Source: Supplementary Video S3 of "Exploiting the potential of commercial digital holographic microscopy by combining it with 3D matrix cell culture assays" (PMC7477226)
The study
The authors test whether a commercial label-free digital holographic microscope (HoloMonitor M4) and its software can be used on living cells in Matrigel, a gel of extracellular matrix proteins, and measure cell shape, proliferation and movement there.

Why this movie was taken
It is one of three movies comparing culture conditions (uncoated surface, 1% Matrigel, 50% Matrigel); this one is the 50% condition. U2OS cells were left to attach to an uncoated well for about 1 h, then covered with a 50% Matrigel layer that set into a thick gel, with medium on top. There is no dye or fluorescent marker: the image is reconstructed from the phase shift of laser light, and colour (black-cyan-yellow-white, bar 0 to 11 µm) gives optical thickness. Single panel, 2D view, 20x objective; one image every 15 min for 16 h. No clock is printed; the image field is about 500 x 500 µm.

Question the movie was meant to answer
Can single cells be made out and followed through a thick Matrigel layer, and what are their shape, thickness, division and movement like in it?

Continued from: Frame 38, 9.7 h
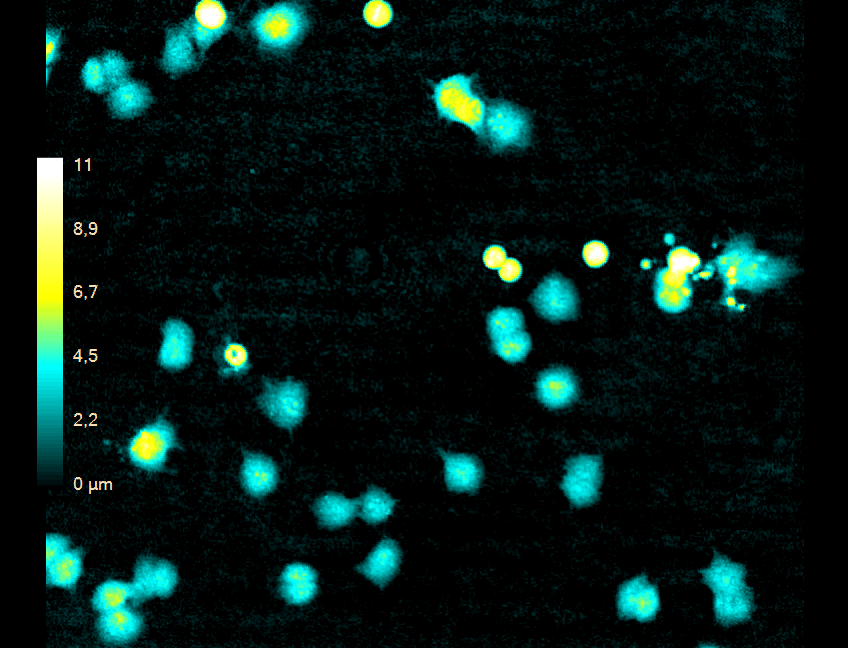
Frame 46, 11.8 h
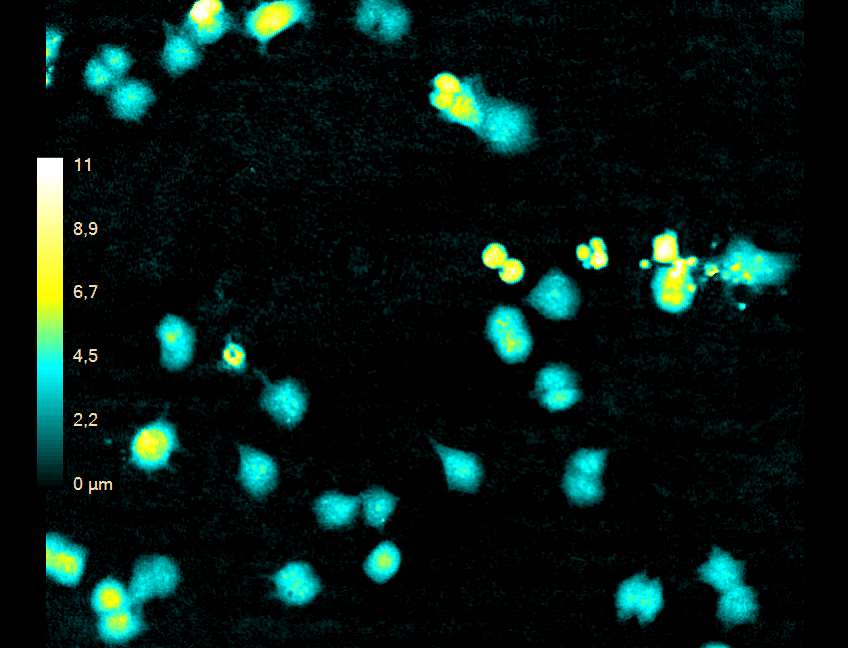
Normal division continues, while two cells held round for hours leave that state abnormally. Below the central group, a spread cell rounds by 10.2 h, shows a dense bar at 10.5 h, cleaves by 10.8 h, and its daughters thin from about 7-8 to 4-5 µm by 11.0 h. The plate, spindle and cortex can evidently complete their cycle quickly under this gel. The upper-edge cell has become two flat daughters by 10.5 h, confirming mitosis.

The disc above the central group stays whole through 11.5 h, then becomes at least three unequal lobes by 11.8 h, more than 3.5 h after rounding. Apoptosis during arrest is likely, but multipolar division could look similar; re-spreading would decide. The upper-cluster disc, round for about 5 h, shows two unequal lobes at 10.5 h, then one oval mass. Cleavage may have failed, though the field's edge cuts it.

One cell in the upper central pair rounds by 10.5 h and splits by 11.5 h, probably dividing, although overlap obscures it. A thick upper-edge cell draws in and thickens to about 8 µm with a short tail, perhaps early mitotic rounding.

Beside the irregular pair, a bead moves about 14 µm along a thin strand to the survivor's edge between 10.2 and 11.3 h. The survivor is probably reeling it in; uptake itself is not seen.

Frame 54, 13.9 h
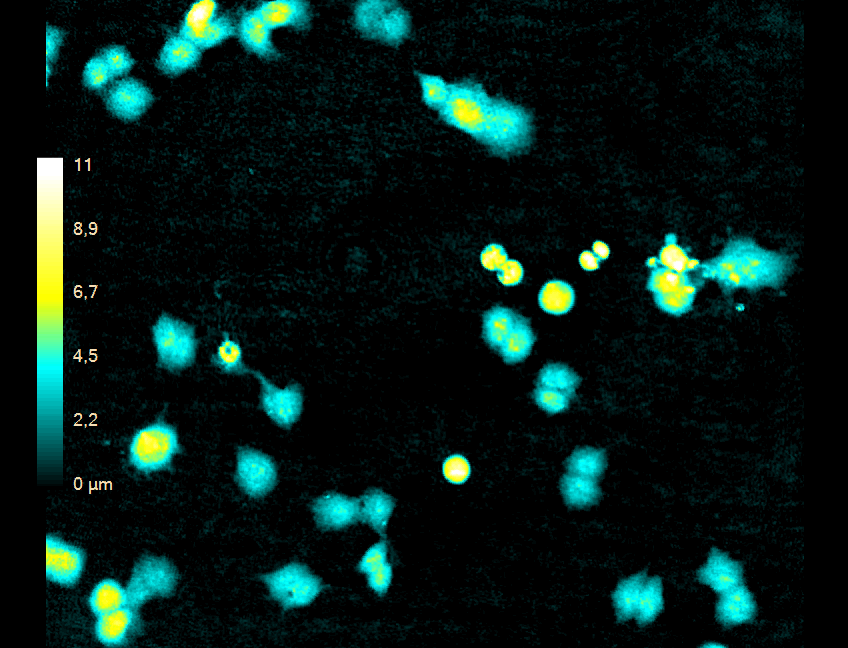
Division dominates again. In the lower field, an oval cell about 5 µm thick rounds by 12.1 h, shows a dense plate-like bar by 12.6 h and cleaves across it by 12.9 h; its daughters have flattened by 13.6 h. A thin process from an intact neighbour reached this cell while it was round and stays in contact. The nearby tapered cell keeps its tail through 13.1 h, then is a compact disc with a bar by 13.6 h, so mitotic entry probably dismantled its adhesions and overrode its polarity. It is uncleaved, as is another cell that rounded near the two spheres by 13.9 h.

The upper central daughters have re-spread, one into a point, supporting division. The thick upper-edge cell became a disc above 11 µm at 12.3 h and two bodies by 12.6 h, confirming mitosis.

The multilobed body regroups into one mass at 13.1 h, then two small spheres, favouring apoptosis over multipolar division. A spread cell's process now reaches the first dying cell's remnant. At the irregular pair's survivor, a ring-shaped fragment disappears between 13.1 and 13.4 h as the cell's front advances over its position; engulfment or overlap would both explain this.

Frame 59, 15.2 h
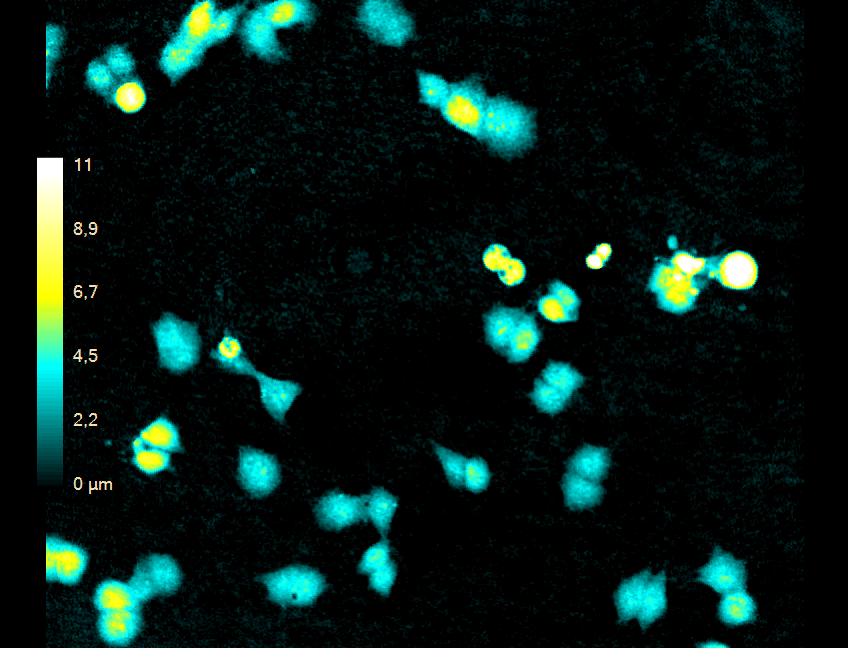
The culture is still cycling late in the recording, with three cells cleaving and two more newly rounded. The formerly tapered cell divided by 14.2 h and its daughters flattened by 14.4 h. One daughter immediately regrew a long point in the direction of the mother's lost tail. In other adherent cells, retraction fibres left during rounding guide daughters back into the mother's footprint (PMC7614879); such a memory is probable here, though no fibre is resolved. The disc near the two spheres shows a dense bar at 14.4-14.7 h, probably the metaphase plate, and splits by 15.0 h; its daughters then thin unequally. A spiky, thick cell on the left pulls into a disc near 11 µm by 14.7 h and is already two daughters by 15.0 h.

The irregular pair's survivor keeps its wedge shape until 14.7 h, then contracts within half an hour to a disc exceeding 11 µm. Mitosis is likely, though detachment or death is possible; beads remain outside it. An upper-left cell also rounded by 14.7 h and is uncleaved.

The cell touching the first dying remnant thickens its process, which widens beneath or around the remnant. Cell mass is evidently moving toward it, but engulfment remains unproven.

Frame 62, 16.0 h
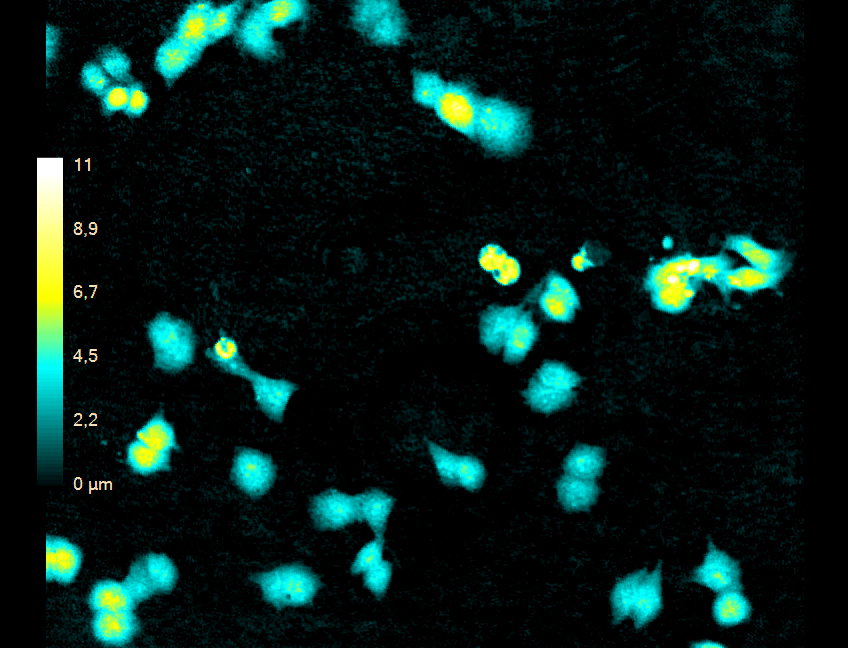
Both suspected mitoses are completed before the recording ends. The irregular pair's survivor cleaves by 15.5 h, less than an hour after contracting, so detachment and death are ruled out. Its daughters elongate and thin from near 11 to about 5-7 µm by 16.0 h while sending points outward, probably as cortical tension falls and adhesions re-form. The upper-left cell stays round through 15.7 h, then is two daughters by 16.0 h, about an hour or more after rounding. The left-hand daughters remain thick and pressed together.

The two long-rounded cells have ended differently. The two small remnants of the one above the central group stay dense until 15.7 h; by 16.0 h one has become a faint patch of about 1-2 µm and the other has shrunk. Such sudden loss of optical thickness suggests membrane rupture and leakage of protein, as in secondary necrosis, supporting death over multipolar division. The upper-cluster mass instead thins to about 7 µm and spreads among its neighbours by 16.0 h, so it probably survived, by slipping out of mitosis or after a faulty cleavage.

Under this gel, the cells divide, re-spread and extend processes, but show little net crawling over 16 h.

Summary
U2OS cells begin as mostly separate, rounded discs about 3-5 µm in optical thickness, attached to the well floor under gel. Most hold position while cycling. For division, a cell contracts into a thicker disc of about 20 µm, probably through cortical actomyosin tension as adhesions loosen. Several show a dense bar, probably the metaphase plate, then cleave across it and flatten again as adhesions re-form. The first division runs from 1.6 to 2.1 h, and others continue to 16.0 h.

Death and failed mitosis accompany division. One cell blebs and fragments from 3.7 h. Central daughters collapse by 5.8 h and never re-spread, and one of the irregular pair breaks up beside its surviving partner. One round cell stays uncleaved from about 8 h, breaks up by 11.8 h and loses optical mass by 16.0 h. Another, in the upper cluster, stays round from about 5 to 10.2 h, becomes lobed at 10.5 h, yet is re-spreading by 16.0 h.

Tapered processes become commoner late, probably as cells engage or remodel the matrix, but net crawling remains slight. The survivor polarises around 9 h, draws in fragments of its dead neighbour, then divides by 15.5 h.

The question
The movie answers this largely for isolated cells. They can be made out and followed through the gel for 16 h. They change from discs (0.0 h) to more tapered shapes (16.0 h), usually 3-5 µm thick when spread and 7 to over 11 µm when round. Division is clearest: rounded cells and paired daughters at 2.1 h, re-spread daughters at 6.3 h. After removing shared drift, tracked isolated cells moved a median of about 1.4 µm in 4 h. The same tracking gave about 1.7 µm in the authors' uncoated movie and 13 µm in the 1% Matrigel movie. So a thin coat goes with crawling, and cells on an uncoated well barely crawl with or without thick gel.

Touching cells are harder: overlap hid cleavages and fates in the upper pair and irregular pair (6.3, 9.7 h). Thickness is optical, affected by focus (0.5 h) and capped at 11 µm. Vertical movement is unseen.

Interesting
1. Mitotic timing and outcome varied widely. Most cells cleaved within 0.3-1.3 h of rounding, one took about 2 h, one broke up after more than 3.5 h, and one stayed round about 5 h then re-spread. Death and slippage are known to compete during mitotic arrest under antimitotic drugs (PMC3006339), which could explain the last two. Gel is not required for the delay: in the uncoated movie one cell also stays a dense, uncleaved disc from about 5 h to the end. Confidence is high for the delays, low for the cause. Test with H2B and tubulin reporters, an Mps1 inhibitor, and gels of different stiffness.

2. Living cells handled dying neighbours: one process reached the first remnant and thickened (13.9-16.0 h), and the survivor drew in a bead over about 14 µm (10.2-11.3 h) before a ring-shaped fragment vanished at its front (13.4 h). Cancer cells are known to engulf dead ones (PMC6695441). However, another process contacted a healthy dividing cell, so extension is not specific to corpses. Confidence is moderate for retrieval, low for engulfment. Test with pH-sensitive dye on dying cells, confocal stacks and phosphatidylserine blocking.

3. Cells grew points late yet barely translocated, and one daughter regrew its mother's tail in the same direction. Because uncoated cells also stay put, gel confinement need not be the cause; weak grip on the uncoated floor may be enough. Confidence is moderate for the pattern, low for the cause. Test by plating cells on 1% Matrigel before covering them with 50% gel, with inhibitors of matrix proteases or ROCK.

